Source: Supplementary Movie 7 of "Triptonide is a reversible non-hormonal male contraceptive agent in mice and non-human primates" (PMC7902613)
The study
The authors give triptonide, a compound purified from a Chinese medicinal herb, by mouth once a day to adult male mice and cynomolgus monkeys (Macaca fascicularis), and examine sperm shape, movement and number, and fertility, during dosing and after it stops.

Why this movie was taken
It belongs to the 8-week monkey test and shows the control arm: ejaculated sperm from adult males that received vehicle only, no triptonide, for 8 weeks. A companion movie shows the treated arm. Semen was collected by rectal probe electrical stimulation under ketamine, kept at 37 °C for 30 min, then diluted in sperm medium; for counts and motility it was viewed in a pre-warmed (37 °C) Makler chamber. One panel, 720 by 576 pixels. No fluorescent marker is described; sperm appear dark on a green background, and the green is not explained. No clock or scale bar is visible, and frame interval and magnification are not given. Many frames are duplicates (747 frames).

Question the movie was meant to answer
What do the shape and movement of ejaculated sperm look like in monkeys given vehicle for 8 weeks?

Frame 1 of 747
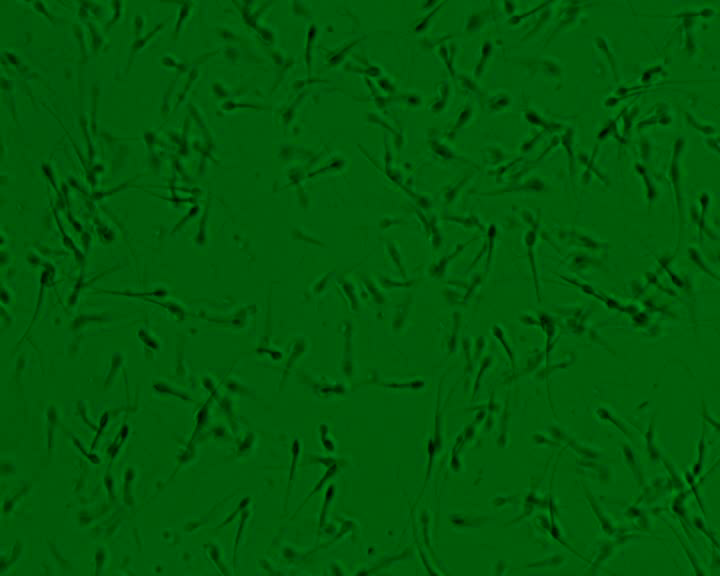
These are ejaculated macaque sperm, cells stripped down to deliver a paternal genome. In primate sperm generally, the flat oval head holds condensed DNA beneath an acrosome, the midpiece wraps mitochondria around the base of the flagellum, and dynein motors along the 9+2 axoneme burn ATP to slide microtubules and bend the tail. The head and flagellum are built during spermiogenesis in the testis, and swimming ability matures in the epididymis, so a drug acting at either stage could change what is ejaculated. This vehicle-only male supplies the reference against which the triptonide-treated animals are judged.

The sample is rich in sperm, and most of those in focus have the expected plan: a compact oval head in line with a single slender tail, extended straight or in a shallow curve. Tails look short in many cells, probably because the thin distal flagellum gives little contrast or leaves the focal plane. Heads point in all directions, so the population has no common heading. Several groups overlap or touch, which could be loose agglutination, residual seminal coagulum, or cells crossing at different depths. One still cannot show which cells are beating; blurred cells may be moving or simply out of focus.

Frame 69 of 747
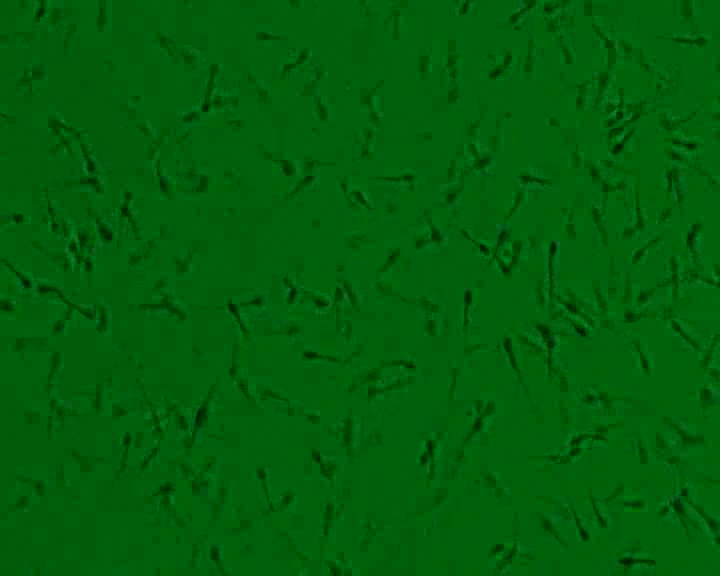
Many of these sperm are swimming under their own power. Between the two moments most have changed position or been replaced, while a minority stay almost where they were, so bulk flow or stage drift cannot account for the reshuffling. Moving cells still point in every direction, as expected of independent swimmers without a shared guidance cue. Dynein-driven flagellar bending is presumably the motor, but individual tail waves are not resolved here.

A second group is held locally. Right of centre, one sperm keeps its head near the same spot while its tail changes angle, and a neighbouring pair remains together. These heads are probably stuck to glass, or to each other, with any beating spent on pivoting rather than progress; passive rocking by neighbours is also possible.

Some overlapping groups, such as the upper-left tangle, have dispersed, favouring transient crossings there over firm agglutination. Fewer sharp cells now is not good evidence of a real loss, because the video itself becomes coarser after its first frames.

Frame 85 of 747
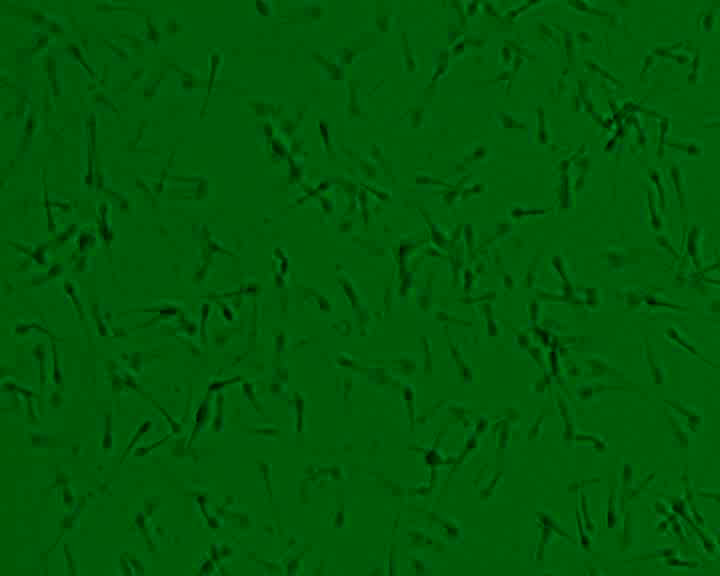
Two populations persist: free swimmers that turn over quickly and a minority held at fixed sites. Across most of the field, sperm are replaced within a few frames, while a broad-headed form left of centre and a sperm near the right edge stay almost in place. The broad form soon shows two tails forking away from it, so it is probably two sperm held side by side by their heads. Such a contrast between neighbours means the free cells are propelling themselves, probably with flagella powered by ATP from mitochondria and glycolysis; without a frame interval or scale, their speed cannot be given.

Right of centre, the held pair is now a denser knot of several heads. Groups near the upper and lower right also stay put, with tails pointing several ways. Passing sperm may be sticking to anchored cells or residual coagulum, though some could merely be crossing. The earlier case for transient crossings therefore applies to the dispersed tangle, not to these groups.

The amount of dark, cell-like detail changes little across the interval, so there is no sign of cells being lost.

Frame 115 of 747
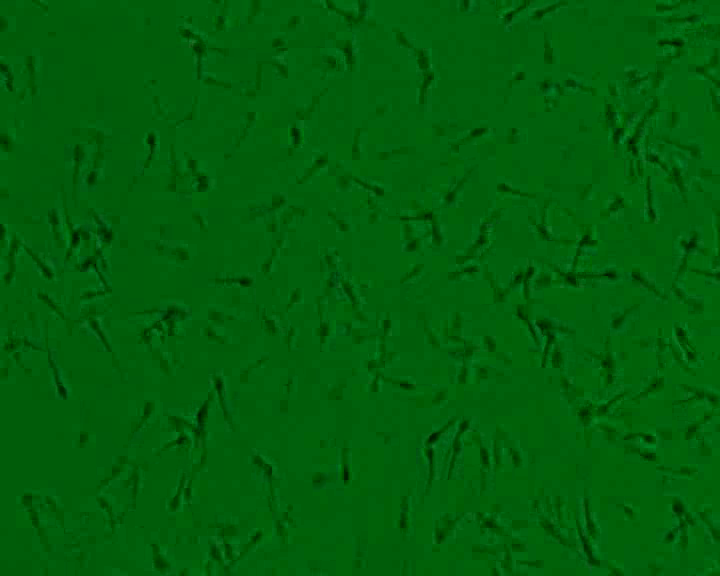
Most free sperm keep swimming and trading places within a few frames, while the anchored sites persist but their company changes, so encounters there look largely reversible. The knot right of centre thins to a few cells around one site, where a downward-pointing tail persists as neighbouring tails change angle or disappear. This weakens the earlier suggestion that passing sperm are building up there: many were probably crossing or held only briefly by an anchored cell. The upper-right knot also loosens into a more open group, and the tangle left of centre has largely dispersed. Firm, spreading agglutination would be expected to keep or add cells.

One sperm right of centre, its head pointing left, shifts only slightly while its neighbours are replaced. It could be weakly motile or passively drifting, an intermediate state between the two groups. Most sharply focused cells keep the oval-head, single-tail form, with no obvious common bend, though fine flagellar defects would not be resolved here.

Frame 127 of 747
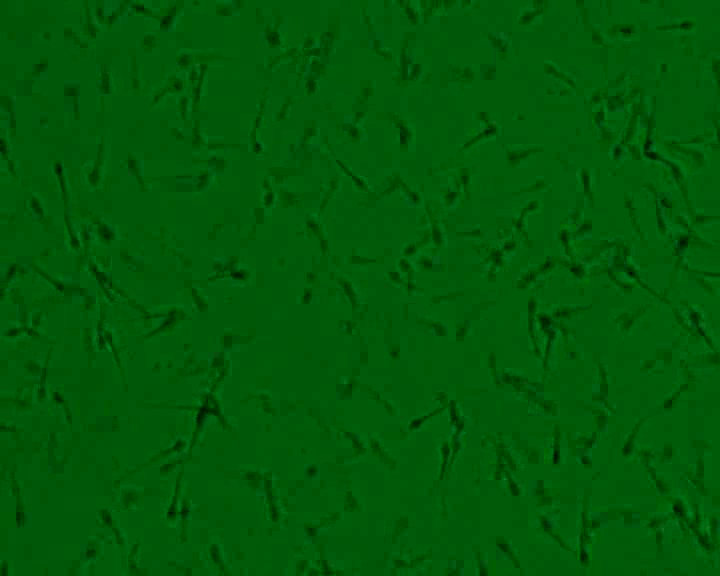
The vigorous majority keeps swimming, and some sperm now appear to pass from the free group to the held one. Near the left edge, an elongated cell, or two aligned end to end, appears about midway through the interval and then barely moves while its neighbours are replaced. A long diagonal cell above the right-of-centre knot likewise stays after arriving. Probably their heads have touched glass, mucus or another sperm, but too little time has passed to distinguish lasting attachment from a pause.

The knot itself keeps its downward-pointing tail, while the cell beside it shifts from slanted to nearly upright, by pivoting or by exchange with another swimmer. The lower-left cluster also stays in place but opens from a narrow bundle into a star, as expected if several tethered flagella beat or companions come and go. With local exchange and no general growth of clumps, held cells remain a minority, and this vehicle sample still looks predominantly motile.

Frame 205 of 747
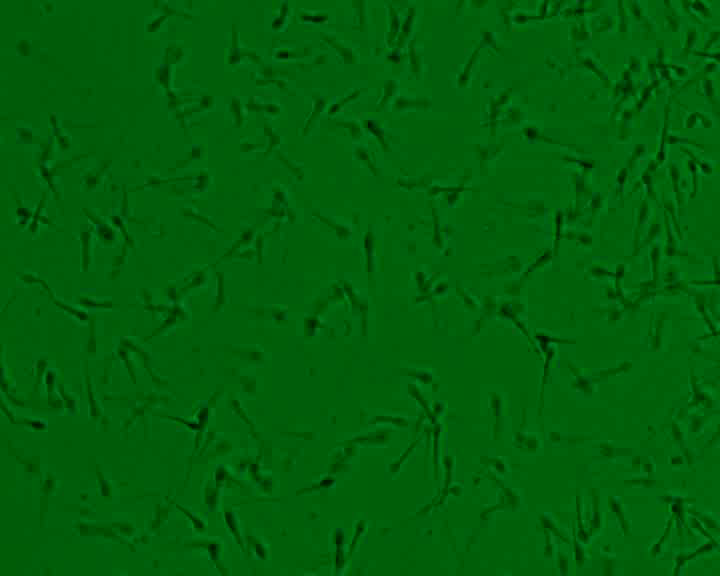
The sperm that stay anchored now separate from those that only stop briefly. The knot right of centre keeps its downward-pointing tail throughout, as do the lower-left group and two other sites, while their neighbours keep changing. Left of centre, two sperm stay joined at their heads with both tails trailing the same way at a narrow angle of roughly 45 degrees. Above and left of the knot, another two sperm hold their heads in place a short distance apart. In contrast, the two recent arrivals flagged earlier, near the left edge and above the knot, are gone. Those cells were probably paused or weakly stuck, and either pulled free or were knocked loose.

Most free sperm keep swimming in all directions. Crowding rises near the upper right edge late in the interval, where several long cells lie roughly side by side. Swimmers may be gathering around cells or coagulum held there, but crowding at that edge has come and gone before, so this is not yet firm agglutination.

Nearly all cells in focus still have one oval head in line with one tail. One sharply arched form in the crowd could be a folded tail or a bend caught mid-beat.

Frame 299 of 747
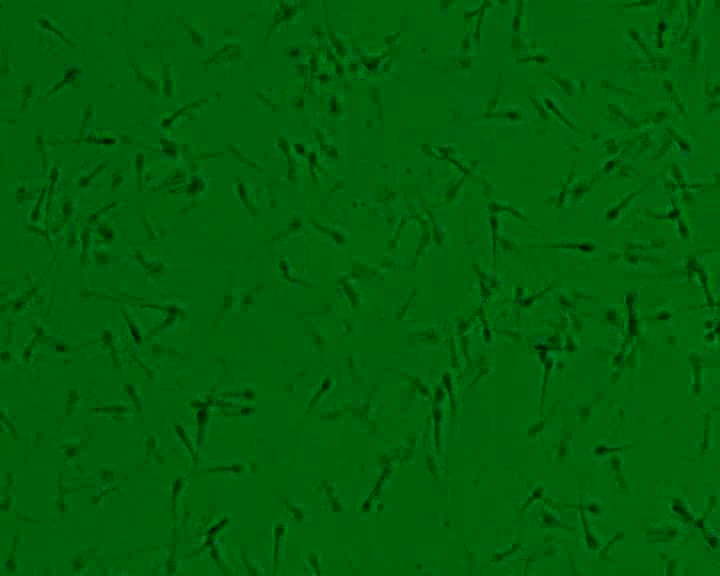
The swimmers keep redistributing without locking together. Crowding near the upper right edge thins by the end. A denser tangle of heads and tails forms above the right-of-centre knot early on and disperses a few frames later, and another loose group of heads now sits near the top, left of the midline. Such brief gatherings fit independently propelled sperm crossing or colliding. A loose, mobile cluster is possible, but I cannot tell whether the same cells recur. A slanted file at upper right lasts longer before loosening, so some contacts probably involve temporary sticking.

The anchored minority looks durable. The right-of-centre knot keeps its downward tail, and the lower-left, lower-centre and lower-right sites persist while their companions change. The lower-left star now has two heads pointing sideways beside the upright cell. Firm adhesion at a few heads, with passing sperm turning over around them, explains this better than progressive agglutination. Free cells still outnumber held ones, with no evident loss of motility.

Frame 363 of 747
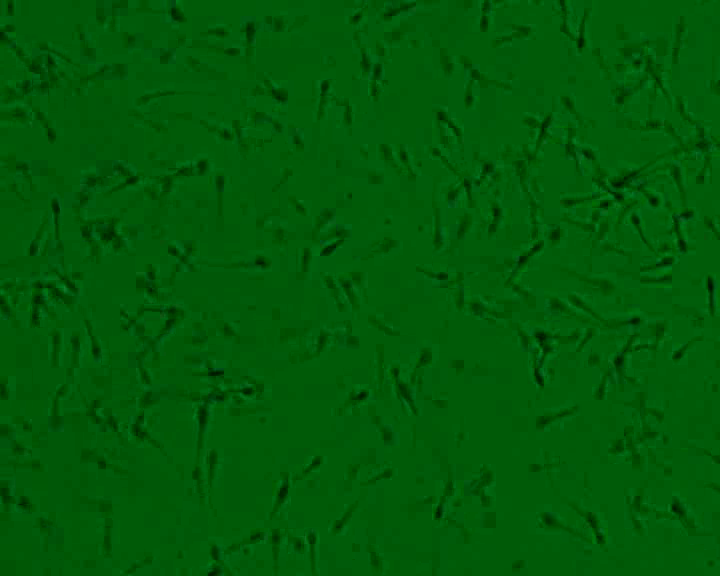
The upper-right group now behaves like a site of lasting contact. Several long cells converge there early in the interval, and a slanted bundle persists while individual sperm change angle or position. Beside it, a sperm with its head pointing downward stays almost fixed, as does an upright one near the right edge. Probably a few heads have stuck to glass, mucus or each other and now obstruct passing swimmers. This shifts my earlier view of that crowding as mostly brief encounters toward local sticking, although no wider clumping follows.

The lower-left site shows the opposite turnover: its upright sperm loses its sideways companions, stands nearly alone midway, then has others beside it again. Its anchor is therefore durable, while the extra contacts are reversible. The right-of-centre knot also stays, but a head now lies where its downward tail was, so a cell has pivoted or been exchanged. Elsewhere the group of heads near the top quickly disperses, and free sperm keep trading places in all directions, with no evident loss of motility.

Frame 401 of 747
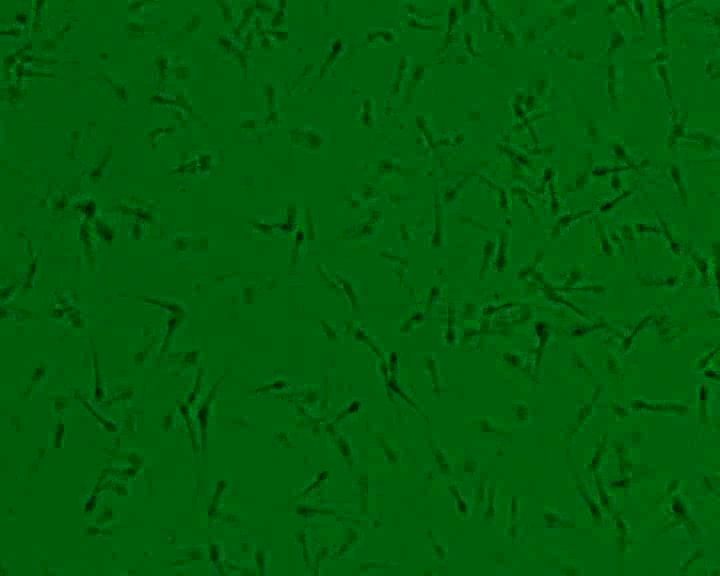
The upper-right gathering comes apart while the free sperm keep swimming, so most of its members were held only temporarily. Its slanted bundle stays crowded through the first half of the interval, then opens into separate cells pointing different ways. This weakens my earlier reading of lasting contact for the group as a whole, although the sperm with its head pointing downward beside it still barely moves. Probably a few stuck heads briefly trapped or obstructed swimmers, which then pulled free.

The right-of-centre knot regains its downward tail almost at once and keeps it, so the head seen there last time was more likely a passing sperm than a pivot or replacement. The lower-left upright sperm gains a partner that forms a V with it, while the lower-centre pair briefly fans into a star before narrowing again. These heads stay anchored as neighbours turn over, by swimming or by flagella swinging around a fixed point. Clumping does not spread, and motility shows no evident decline.

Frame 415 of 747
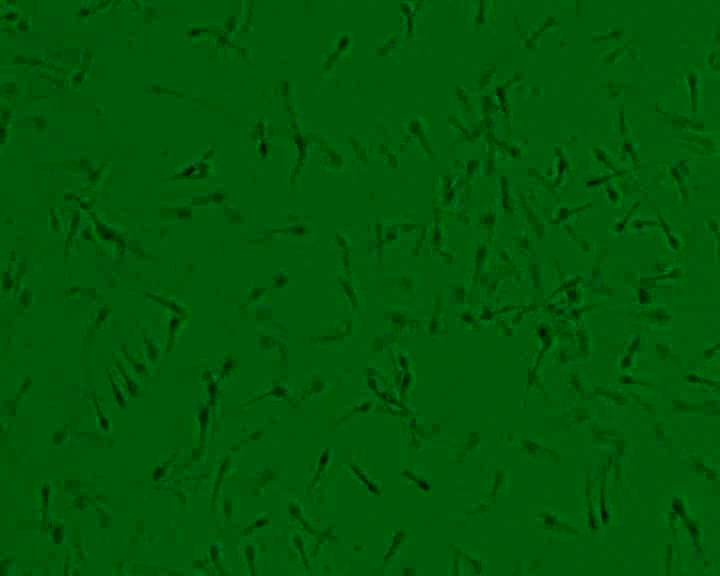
Free sperm keep swimming, but contact at upper right lasts longer than I last suggested. There, a crossed trio (one head pointing left, one downward, one lying diagonally) shifts slightly but keeps its arrangement throughout, and the angled pair beside it also persists. Some cells left this gathering, yet a core probably remains joined by head or tail contact, or tethered to the glass or mucus.

Other contacts turn over. Between this group and the right-of-centre knot, long cells swing from a loose tangle into a slanted line, while the knot keeps its downward tail. The lower-left sperm loses its V-forming partner but gains cells near its head, and the lower-centre pair becomes a small star. A centre-left group disperses, so clumping is still local.

The evenly spaced parallel sperm at left may be one swimmer repeated by video blending, so I would not infer coordinated swimming. There is no evident loss of motility.

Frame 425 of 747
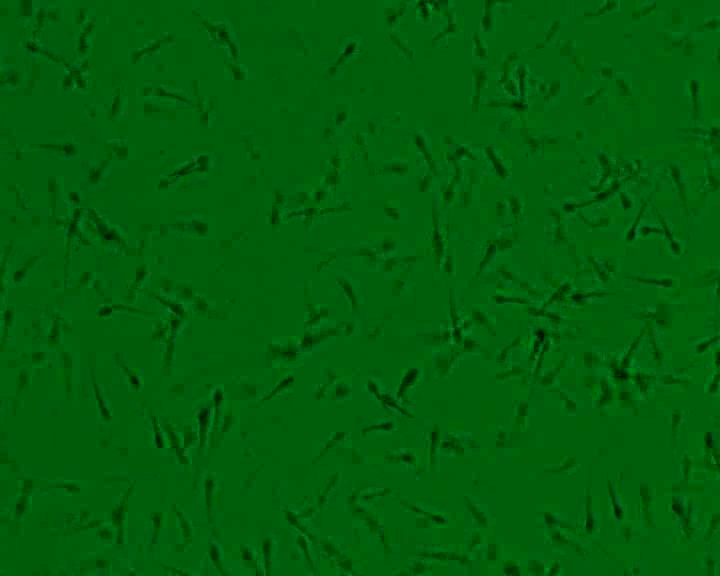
Free sperm keep swimming, while the anchored ones go on acting as sites of local contact. Below and right of the knot, a slowly shifting sperm with its head pointing downward is joined late in the interval by several others, making a star. It probably obstructs or snags passing swimmers, though some may just be crossing.

The upper-right core holds: its left- and downward-pointing heads stay together, although the diagonal member becomes indistinct, and the angled pair keeps its shape with another slanted sperm. Lasting head or tail contact remains the best explanation. Above the knot, a sperm's arched tail straightens as its head shifts a little, consistent with flagellar bending, though an exchange of cells is possible.

At left the parallel rank disappears within a few frames, leaving one nearly stationary sperm at its end, so it gives no support for coordinated swimming. The lower-centre star narrows to its pair, so contacts still turn over without general agglutination.

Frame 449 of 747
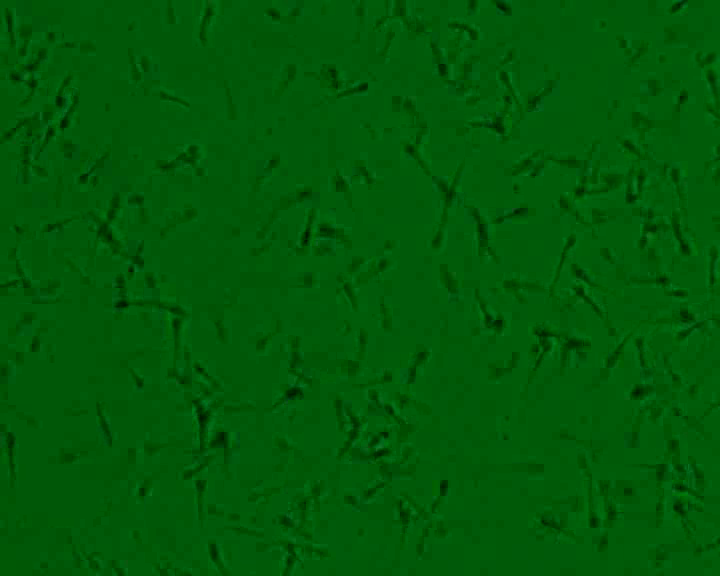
The free sperm keep swimming and exchanging places in all directions, while contacts form and break around the same few anchored cells. The star below and right of the knot breaks up within a few frames, so most of its members were probably crossing or only briefly obstructed, rather than snagged as I suggested. The knot keeps its downward tail and gains sideways companions late.

The lower-centre pair gathers the most company, growing into a crowded tangle of heads and tails that is looser by the end but still has several cells. Its anchored heads probably snag or obstruct arriving swimmers. At left, the head-to-head pair keeps its joint while its tails stand at roughly a right angle, one sideways and one hanging; they were much closer together early in the movie, so the joint has been opening like a hinge. A third sperm lies along the sideways tail with its head pointing away, so this contact has gained a member.

At upper right, the left-pointing head persists, but the angled pair loses its slanted member as a clear cell while its partner remains. Even long-lasting contacts can therefore loosen, although that cell may simply have left focus. Motility shows no evident decline.

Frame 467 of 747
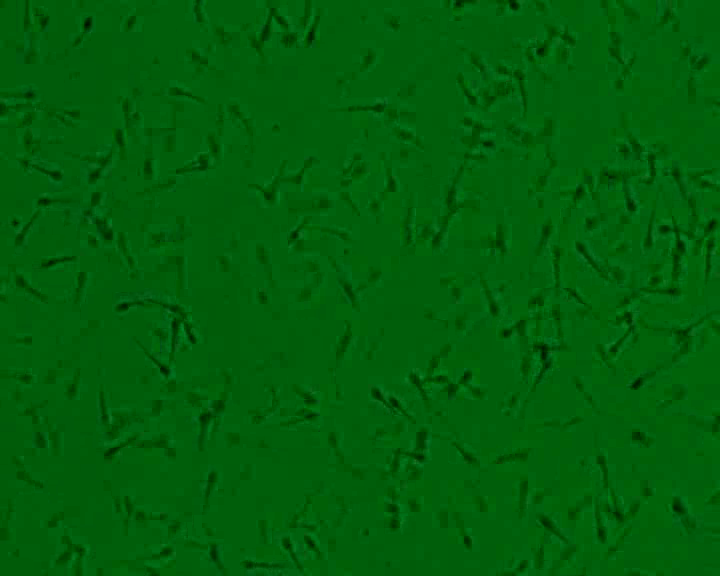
The swimmers keep propelling themselves through a scattering of held cells, and the large gatherings again fail to become lasting clumps. The lower-centre tangle regroups into a compact star in the second half of the interval, then opens into separate sperm pointing different ways. Its anchored heads probably obstruct swimmers briefly rather than bind them. At upper right, several heads draw together early, then spread out, supporting a transient crowd around a few stuck cells.

Individual attachments last longer. The right-of-centre knot keeps its downward tail, and the lower-left upright sperm stays as its neighbours turn over. Near the right edge, a head-down sperm holds its place and gains a sideways companion from about midway. At left, the right-angled pair also persists, but late on other sperm fan out beside its hanging tail, so this contact can gather passing cells too. Whether they will stick is unclear. There is no evident loss of motility.

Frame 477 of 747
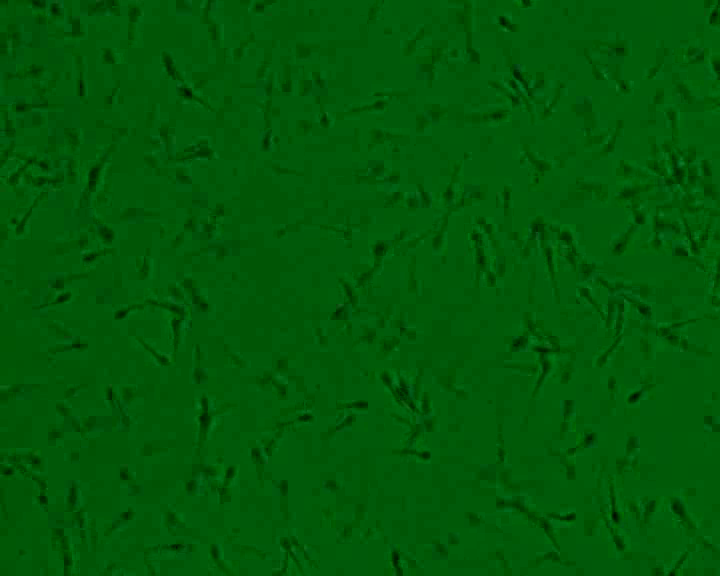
The free sperm keep swimming and reshuffling, while a new crowd builds around cells held near the upper right edge. Several sperm converge there early, form a dense star of heads and tails by mid-interval, then loosen slightly without dispersing. Probably a few heads stuck to glass, mucus or each other are obstructing arriving swimmers; previous crowds here opened again, so this is not yet lasting agglutination. Just below it, two slanted sperm stay almost in place as neighbours change, and more cells briefly line up around them.

The extra cells beside the left right-angled pair mostly disappear, leaving the hanging tail. That answers the doubt from last time: most were passing or briefly held. The lower-centre pair regains companions, however, as a slanted bundle that persists for most of the interval, so its contacts break and re-form. The knot keeps its downward tail, and the lower-left upright sperm also stays. Motility shows no evident decline.

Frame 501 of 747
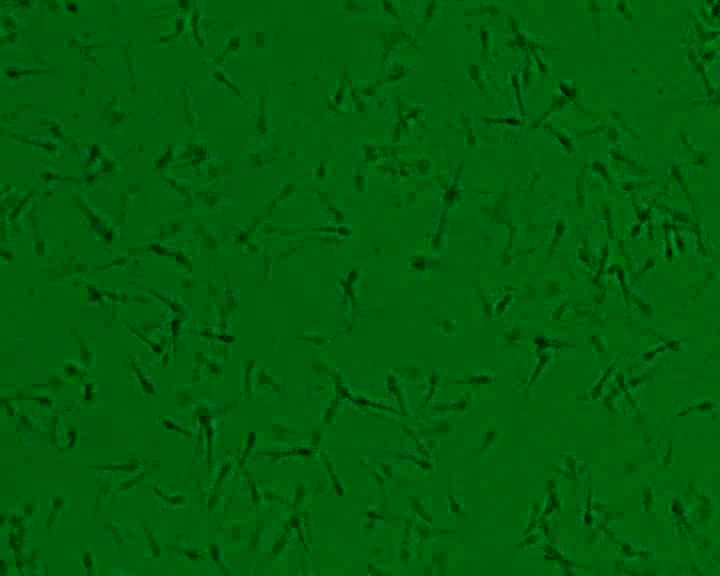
The free sperm keep swimming, while the open centre shows both old anchors and a new visitor. A sideways sperm with its tail trailing left holds nearly still through the interval as neighbours change; its head has probably touched glass or another sperm. Below it, a second sperm joins a short cell that has been fixed at the centre all along, making a small upright V. The long upright form above and right of them is also not new: it is two sperm held at fixed sites since early in the movie, now lined up so that one tail runs toward the other head.

The dense star near the upper right edge opens almost at once, then a looser crowd gathers there. Two head-down sperm stay through the second half as others turn over. Their heads are free and slightly splayed while their tails run up to one place, so tail contact, with each other or with mucus, explains them better than stuck heads.

At left, the third sperm's tail comes away from the head-to-head pair late on, but the pair itself holds, its tails now about 120 degrees apart. The lower-centre bundle opens into a loose chain. The knot's downward tail and the lower-left upright sperm remain. There is no evident loss of motility.

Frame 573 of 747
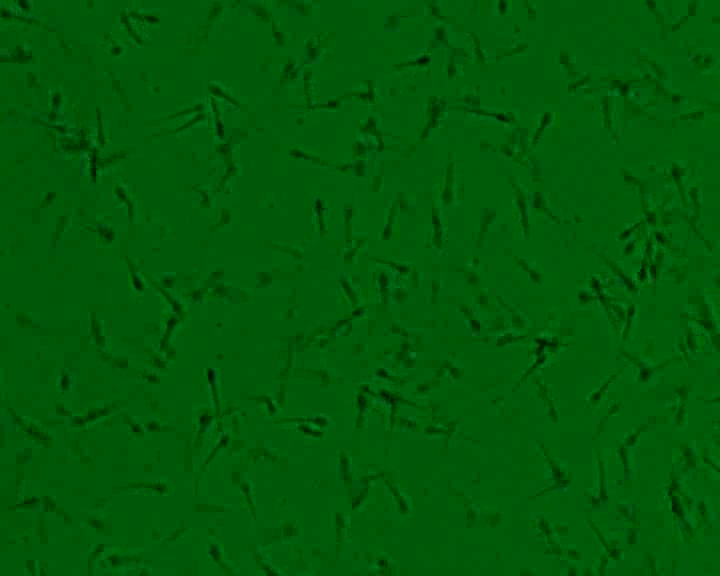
The free sperm keep swimming and exchanging neighbours, while a tail-joined group builds near the right edge. The two head-down sperm there stay together throughout, and by the end about five or six heads splay outward like a fan with tails converging on one place. Tail contact, either tail to tail or onto mucus or coagulum, is the likely link. It stays local.

At the centre, the sideways sperm with its tail trailing left lingers, edging forward before I lose it; it was probably slowed rather than firmly stuck. Above and right of it, the long upright form bends apart and lines up again, so its two sperm stay anchored while their tails swing.

At upper left, two side-by-side sperm pointing the same way swing slowly across their own axis. Fine tails run back from them toward an anchored sperm, so they are probably tethered by their tails and pivoting about it; forward swimming would carry them head-first.

The right-of-centre knot blurs among passing cells midway, then reappears with its downward tail, so its anchor holds. At left, the head-to-head pair keeps its joint with tails about 120 degrees apart. The lower-left upright sperm briefly sits in a star. Motility shows no evident decline.

